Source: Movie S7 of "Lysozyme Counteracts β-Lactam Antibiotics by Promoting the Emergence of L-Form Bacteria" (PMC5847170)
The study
The authors ask how Gram-positive bacteria respond to β-lactam antibiotics in osmoprotective (isotonic) medium, and how enzymes that cut the peptidoglycan cell wall, such as lysozyme, affect that response. They are interested in the L-form, a state in which bacteria live without a cell wall.

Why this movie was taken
Most of the work uses Bacillus subtilis; this movie looks at another Gram-positive species, the actinobacterium Corynebacterium glutamicum (strain ATCC13032). Two panels side by side: left, penicillin G (PenG, which blocks cell wall assembly) alone; right, PenG plus lysozyme. Phase contrast, no fluorescent marker. Cells sit in a glass-bottom dish under a thin layer of NB/MSM (nutrient broth with sucrose, magnesium and maleic acid) with 0.2% agar, at 30°C. One image every 5 min; the number at top right is time in min, 0 to 1110 (about 18.5 h). Scale bar 5 µm. The drug and enzyme concentrations for this movie are not stated.

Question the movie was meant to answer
How do the growth and shape of C. glutamicum cells in PenG compare over time with and without lysozyme?

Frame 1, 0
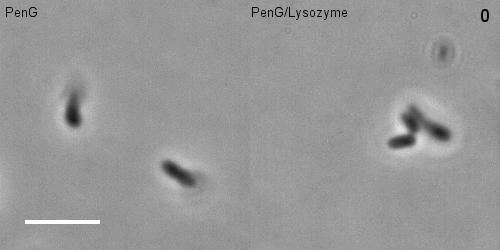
Corynebacterium glutamicum keeps its rod shape with a layered envelope: a peptidoglycan mesh outside the plasma membrane, linked to arabinogalactan and capped by a mycolic acid outer layer. From other work, it lacks MreB and does not build along its sides as B. subtilis does. DivIVA gathers the wall-synthesis machinery at the poles, so rods lengthen from their tips, then build a septum and snap apart, often leaving daughters in a V. PenG acylates the penicillin-binding proteins and blocks peptide crosslinking of new wall. Lysozyme instead cuts the glycan strands of wall already made, though the mycolate layer may slow its access. The sucrose medium reduces the osmotic difference across the membrane, so a cell whose wall fails need not burst. The experiment therefore asks whether blocked synthesis alone gives a different fate from blocked synthesis plus removal of old wall, which might let cells grow wall-free as L-forms.

At time 0 the cells in both conditions are still walled: short, phase-dark rods about 2–3 µm long, two with PenG alone and a small angled cluster with both agents, perhaps recent sisters. Their dense cytoplasm and rod outlines show no lysis or rounding yet. Some tilt out of focus, so apparent tapering is not reliable evidence of wall damage.

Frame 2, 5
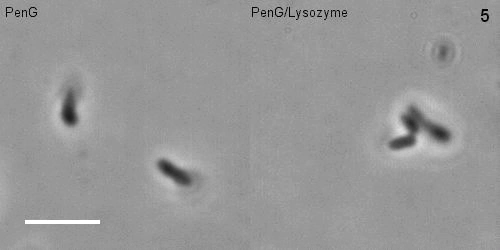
The bacteria have not visibly responded in the first five minutes: in both conditions they keep their length, rod outline and dense cytoplasm, with no bulge, rounding or lysis. The two PenG cells shift together by the same small amount, which is stage or gel drift rather than movement by the cells, as C. glutamicum has no flagella.

This is what the wall chemistry predicts. PenG stops new crosslinks but leaves the old wall intact, so shape should fail only after growth or the cell's own hydrolases have altered enough of that wall, and five minutes is a small part of a generation. The cells with lysozyme also stay rod-shaped, so the enzyme has not yet cut enough glycan to release the membrane from its mould. In B. subtilis lysozyme can strip the wall within minutes to tens of minutes; here the arabinogalactan and mycolate layers probably slow it, though an unstated low dose would look the same.

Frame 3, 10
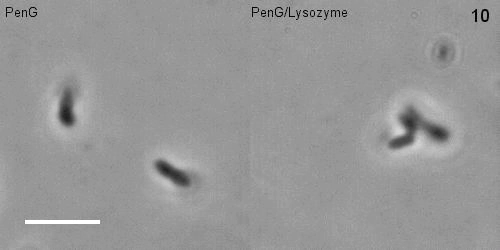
Ten minutes in, the bacteria under both treatments are still walled rods, with no swelling, rounding or loss of dense cytoplasm. The PenG cells keep their length and width and again shift together, which fits continued drift. One of them has a faint waist near its middle, already hinted at five minutes ago. It could be a division site begun before the drug acted, but the dip is too slight to call a septum.

With lysozyme, the cells at the junction of the cluster now overlap in a blurred mass, while the outer ends of the neighbouring rods stay sharp and rod-shaped. A very faint grey body, under 1 µm wide, has appeared beside the free pole of the smaller rod, where nothing dark lay at time 0. It could be the first membrane escaping through cut wall at a pole, or a loose particle out of focus; it is too weak to decide. The small cell at the junction has probably pivoted or tilted in the soft agar, so its blur is not safe evidence of wall loss. The existing wall therefore still sets the shape of every rod, and any effect of lysozyme is at most a local beginning.

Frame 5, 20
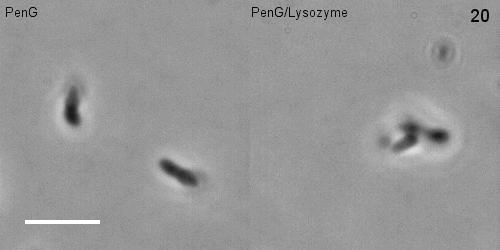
Under PenG alone, the existing wall still holds both cells as rods. The more clearly focused one may be slightly longer (roughly 3.0 to 3.2 µm), which is close to measurement error but would fit some continued tip growth. Its faint waist persists without deepening into a visible septum, so division has not visibly advanced. Neither cell bulges or loses its dense cytoplasm.

With lysozyme, the cluster rearranges, mostly in the last five minutes: the cells fold closer together, and the outer rod swings round while its free end comes to look rounder and darker beside a narrower neck. That could be the first local failure of the wall, with the membrane bulging where cut glycan is not replaced. A rod tilting in soft agar would look similar, and the reorientation makes that at least as likely. A blurred body beside the smaller rod, faintly present earlier, is now more distinct; it may be an out-of-focus cell or a bleb. No cell has clearly rounded up or lysed.

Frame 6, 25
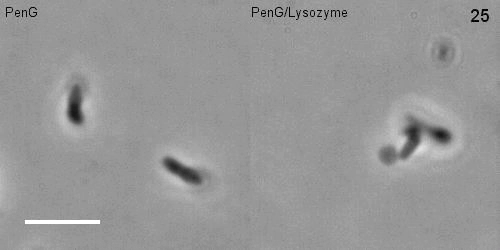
With lysozyme, the wall of one rod has probably failed at or near a pole, letting the membrane push out through the gap. The pale body beside that rod is now a smooth sphere touching its tip, having widened from roughly 0.8 to 1.3 µm in five minutes. This makes a bleb or emerging protoplast the better reading of the body I left open at clock 20, though improved focus may exaggerate its growth. Tripling in volume is too fast for biosynthesis; cytoplasm flowing out of the rod plus water entry would explain it, and the sphere's paleness and the rod's greyer near end fit diluted contents. A pole is a plausible weak point, because new wall is inserted there: PenG leaves it poorly crosslinked while lysozyme cuts its glycan. The sphere has not burst, as expected in sucrose.

The outer rod keeps its dark, swollen-looking end, still ambiguous. The cells with PenG alone remain rods.

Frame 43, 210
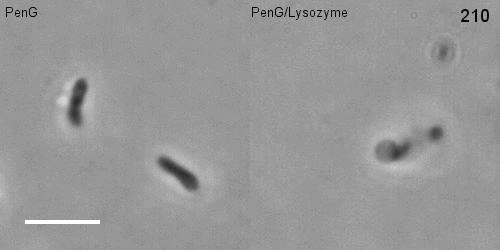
Over these three hours lysozyme has let one cell's membrane escape and swell, while PenG alone has slowed growth without destroying rod shape. With both agents, the bleb has not burst. It kept nearly the same width to about clock 125 while becoming denser, then widened from about 1.3 to 1.6 µm and paled, sliding over the end of the rod, which is still dark. Paling in step with a near doubling in volume fits water entry diluting existing contents, so this is not yet L-form growth.

The outer rod became a very dark disc in one five-minute step, between clocks 70 and 75. The disc is under 1 µm across, hardly wider than the rod, so the rod probably tipped onto its end rather than rounding up. After about clock 145 it pales steadily, through lost contents or sinking from focus. The third cell, between them, has faded to faint material that may be emptied wall.

The PenG-only cells remain undivided rods; both settle flat, and the better-focused one has lengthened from about 3.1 to 3.5 µm. Blocked crosslinking probably limits polar extension while the uncut wall still confines the membrane. One end of that rod is slightly swollen, to nearly 0.9 µm against 0.65 µm elsewhere, perhaps weakened polar wall; its waist has not become a septum. From about clock 175 a small bright body appears beside the other rod and intensifies, possibly a bleb or shed envelope out of focus.

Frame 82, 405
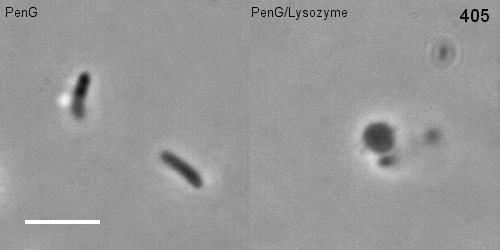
With both agents, the blebbed cell has probably begun to grow without a wall-imposed shape. Near clock 225 its sphere slips off the rod it overlay and lies beside it, so its outline is now clear. It widens from about 1.6 to 2.1 µm, roughly doubling in volume, and darkens mainly between clocks 295 and 355. Water entry alone would make it paler, so the darkening points to added cytoplasm. The neighbouring rod, about 2 µm long once uncovered, shrinks to a stub near 1 µm; even if all its loss passed into the sphere, it would account for only a small part of the gain. Biosynthesis is therefore likely, though focus may add to the darkening. This fits an L-form-like state, but the sphere has not visibly divided. The outer dark disc keeps fading.

PenG alone still leaves rods. One stays near 3.5 µm; its swollen end has slimmed back to the width of the rest, which removes the waist and weakens the division-site idea. The other acquired a dark half and a greyer half in a single step, between clocks 280 and 285, so tilt or focus is the likelier main cause, not slow loss of contents from one compartment. The bright body beside it has brightened to about clock 345 and stays attached, and a fainter one has appeared at a pole of the first rod. These may be escaped vesicles or shed envelope seen out of focus.

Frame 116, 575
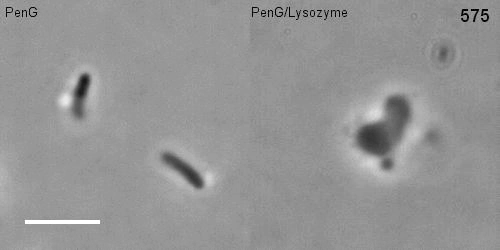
With both agents, the wall-less cell has probably grown by making new membrane and cytoplasm, and it has lost its spherical shape as an L-form would. Its projected area has slightly more than doubled since clock 405. The sphere first enlarged and became angular, to about clock 505; then one corner bulged and pushed out a paler, rounded arm, about 1.6 µm wide, most of it within the next hour. Because the arm is seen emerging from the body, it is probably continuous with it rather than an overlapping second cell, and no separation is visible. Simple swelling would favour a larger sphere; a lobed outline needs extra membrane surface, and in other L-forms excess membrane synthesis drives such blebbing and tubulation (PMC4244569). The arm's paler look may mean it is thinner. The rod stub persists as a small round body, too little lost to have fed this growth, while the outer disc has nearly vanished.

PenG alone still holds the rods near their clock-405 length, neither rounding nor bursting. The half-dark cell keeps its contrast, so progressive loss of contents from one half is less likely. The bright body at the pole of the other rod grows slowly brighter, still possibly a vesicle or shed envelope.

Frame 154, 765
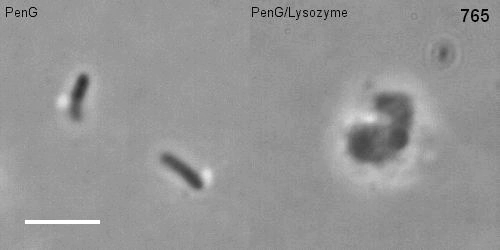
With both agents, the wall-less cell mass has kept growing and become more irregular, as expected when an L-form makes membrane faster than volume and no wall constrains its outline. Its projected area has risen about 1.4-fold since clock 575, while its contents have become somewhat paler on average, so part of the spread may be thinning. The arm bent into a hook within the first half hour and later widened. The body has broadened from about 2.5 to 4 µm, partly because a darker round lobe formed where arm and body meet. That lobe began as a small dark spot near clock 655 and enlarged in place to a little over 1 µm, which favours a bud or local fold over a separate cell settling on the mass; no separation is visible, so division is unproven. The small rod stub faded in place between about clocks 690 and 745, through lost contents or focus, with no fusion seen, and the outer disc has disappeared. The last 25 minutes bring little further growth.

PenG alone still confines both cells as non-dividing rods, one still near 3.5 µm. That rod is paler than earlier without looking broader or more blurred, so it may be slowly losing cytoplasmic density. Nearly 13 hours bring no wall-free outgrowth in focus; the bright bodies beside both rods remain unidentified.

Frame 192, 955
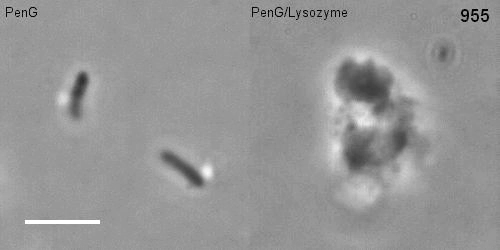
With both agents, the wall-less mass has abruptly pushed out a new lobe and is now probably proliferating as an L-form cluster. Near clock 795 the tip of the hooked arm darkens and points outward; within about ten minutes it has swollen into a rounded bulb more than 2 µm across. Such speed means existing cytoplasm flowing through the arm, perhaps as surrounding gel or an old envelope gave way, rather than new synthesis. The bulb then grows over hours to nearly 4 µm, while the arm and adjoining part of the older body shrink and pale, as expected if they feed it. By clock 835–855 its smooth edge breaks into knobs under 1 µm wide, fitting excess membrane folding into buds without a septum. The cluster's whole outline has grown about 1.4-fold since clock 765, but its dense area only about 1.1-fold, so much of the change is redistribution and spreading. From about clock 900 bright, blurred bodies swell at the opposite side, probably lobes out of focus. Small dark specks gather along the edges, but no daughter visibly separates.

PenG alone still leaves two undivided rods, one near 3.6 µm. The bright body at its pole brightens to about clock 785 and then stays. Blocking synthesis without cutting old wall has not released comparable growth.

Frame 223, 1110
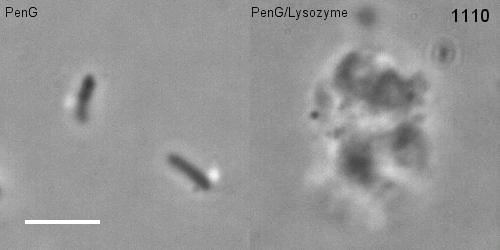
The wall-less mass under PenG plus lysozyme has kept spreading slowly and is probably breaking into several L-form bodies. Its overall outline has grown about 1.15-fold since clock 955. The upper lobe has broadened from nearly 4 to about 5.5 µm and opened into a curved arm and a knobbed body around a paler hollow. It looks paler, so some spreading could be flattening or dilution rather than new mass. The older body now shows two dense centres joined by a grey bridge, and its link to the upper lobe is no longer clear. A dark granule about 0.5 µm wide appears at the edge near clock 1055, and from about clock 1075 a blurred round body lies beyond the upper lobe and drifts further from it. These could be daughters, shed vesicles or lysis debris; thin membrane links may be out of focus, so separation is likely for the blurred body but unproven. The last 25 minutes bring little change.

PenG alone leaves two undivided rods, one still near 3.6 µm. Both have paled gradually, the better-focused one by about a quarter since clock 405, without broadening, so they may be slowly losing cytoplasmic density. After 18.5 hours, the contrast supports the intact old wall as the barrier: blocking synthesis arrests the cells, and lysozyme probably frees their continuing biosynthesis to become wall-free growth. The arrested rods' viability cannot be judged here.

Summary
*C. glutamicum* normally lengthens at its poles inside a peptidoglycan wall that it must keep crosslinking (PMC8262863). Under PenG alone, the better-focused rod lengthened from about 3.0 to 3.5 µm by clock 210, then stayed near 3.6 µm to clock 1110. Neither rod divided, rounded or burst, so the old wall probably held while new wall assembly was blocked. Both rods slowly paled later, perhaps losing cytoplasmic density.

With lysozyme added, a faint body appeared at one rod's pole by clock 10 and was a clear sphere by 25, probably escaping membrane. It kept its width to about clock 125, then swelled and paled by 210, as if diluted. One neighbouring rod abruptly became a dark disc at clock 75, probably by tipping on end, and later faded. From clock 225 to 405 the sphere doubled in volume and turned phase-dark, suggesting biosynthesis. It became angular, put out an arm at about clock 505–555, then a hook and an inner lobe by 765. Near clock 800 the hook's tip swelled into a new bulb within ten minutes; several irregular bodies followed by 1110. This fits L-form growth, with excess membrane driving lobes and perhaps division.

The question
The movie answers clearly for these few cells, and only partly for the mechanism and species. With PenG alone, the cells lengthen slightly, then remain undivided rods (clocks 210, 765, 1110). With lysozyme too, one cell loses its wall-set shape (from clock 25) and grows into a lobed mass, so the dense area in that field rises about fourfold between clocks 210 and 1110; the other rods shrink or fade. The contrast suggests that cutting old wall releases growth that blocked synthesis alone does not. It agrees with other work in which *C. glutamicum* L-forms, once made by blocking wall precursors, propagate in β-lactam levels lethal to walled cells (PMC4244569). However, only two rods and one cluster were followed, with no untreated or lysozyme-only control. Phase contrast cannot prove complete wall loss, PenG rod viability, or separation of daughters, and the late mass is partly out of focus.

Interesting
First, wall failure preceded obvious growth by hours: the bleb is clear by clock 25, but darkening with expansion comes at about 295–355. In the paper's *B. subtilis* movie with both agents, lobed clusters are widespread by clock 145. The cell may need to adapt its metabolism or limit oxidative damage, which restrains *B. subtilis* L-forms (PMC4510147). The delay is fairly certain for this one cell, its cause a guess. Antioxidants or low oxygen, with a redox reporter, would test it.

Second, bright bodies form beside both PenG rods, one from about clock 175 and the other, at a pole, from about 300–400; both brighten and move with their rods. They might be shed envelope or small escaped vesicles out of focus; debris that settled there is less likely because they intensify in place. My confidence is low. Membrane and mycolate dyes with z-stacks would distinguish these.

Third, the bulb near clock 800 formed too fast for synthesis, so stored cytoplasm probably burst past a constraint. Retained envelope, agar or a narrow membrane neck could have held it, and could also explain why most bodies stay clustered. The burst is certain, the constraint unknown. Photobleaching cytoplasmic GFP would test continuity; mycolate labelling and growth in liquid would test the alternatives.

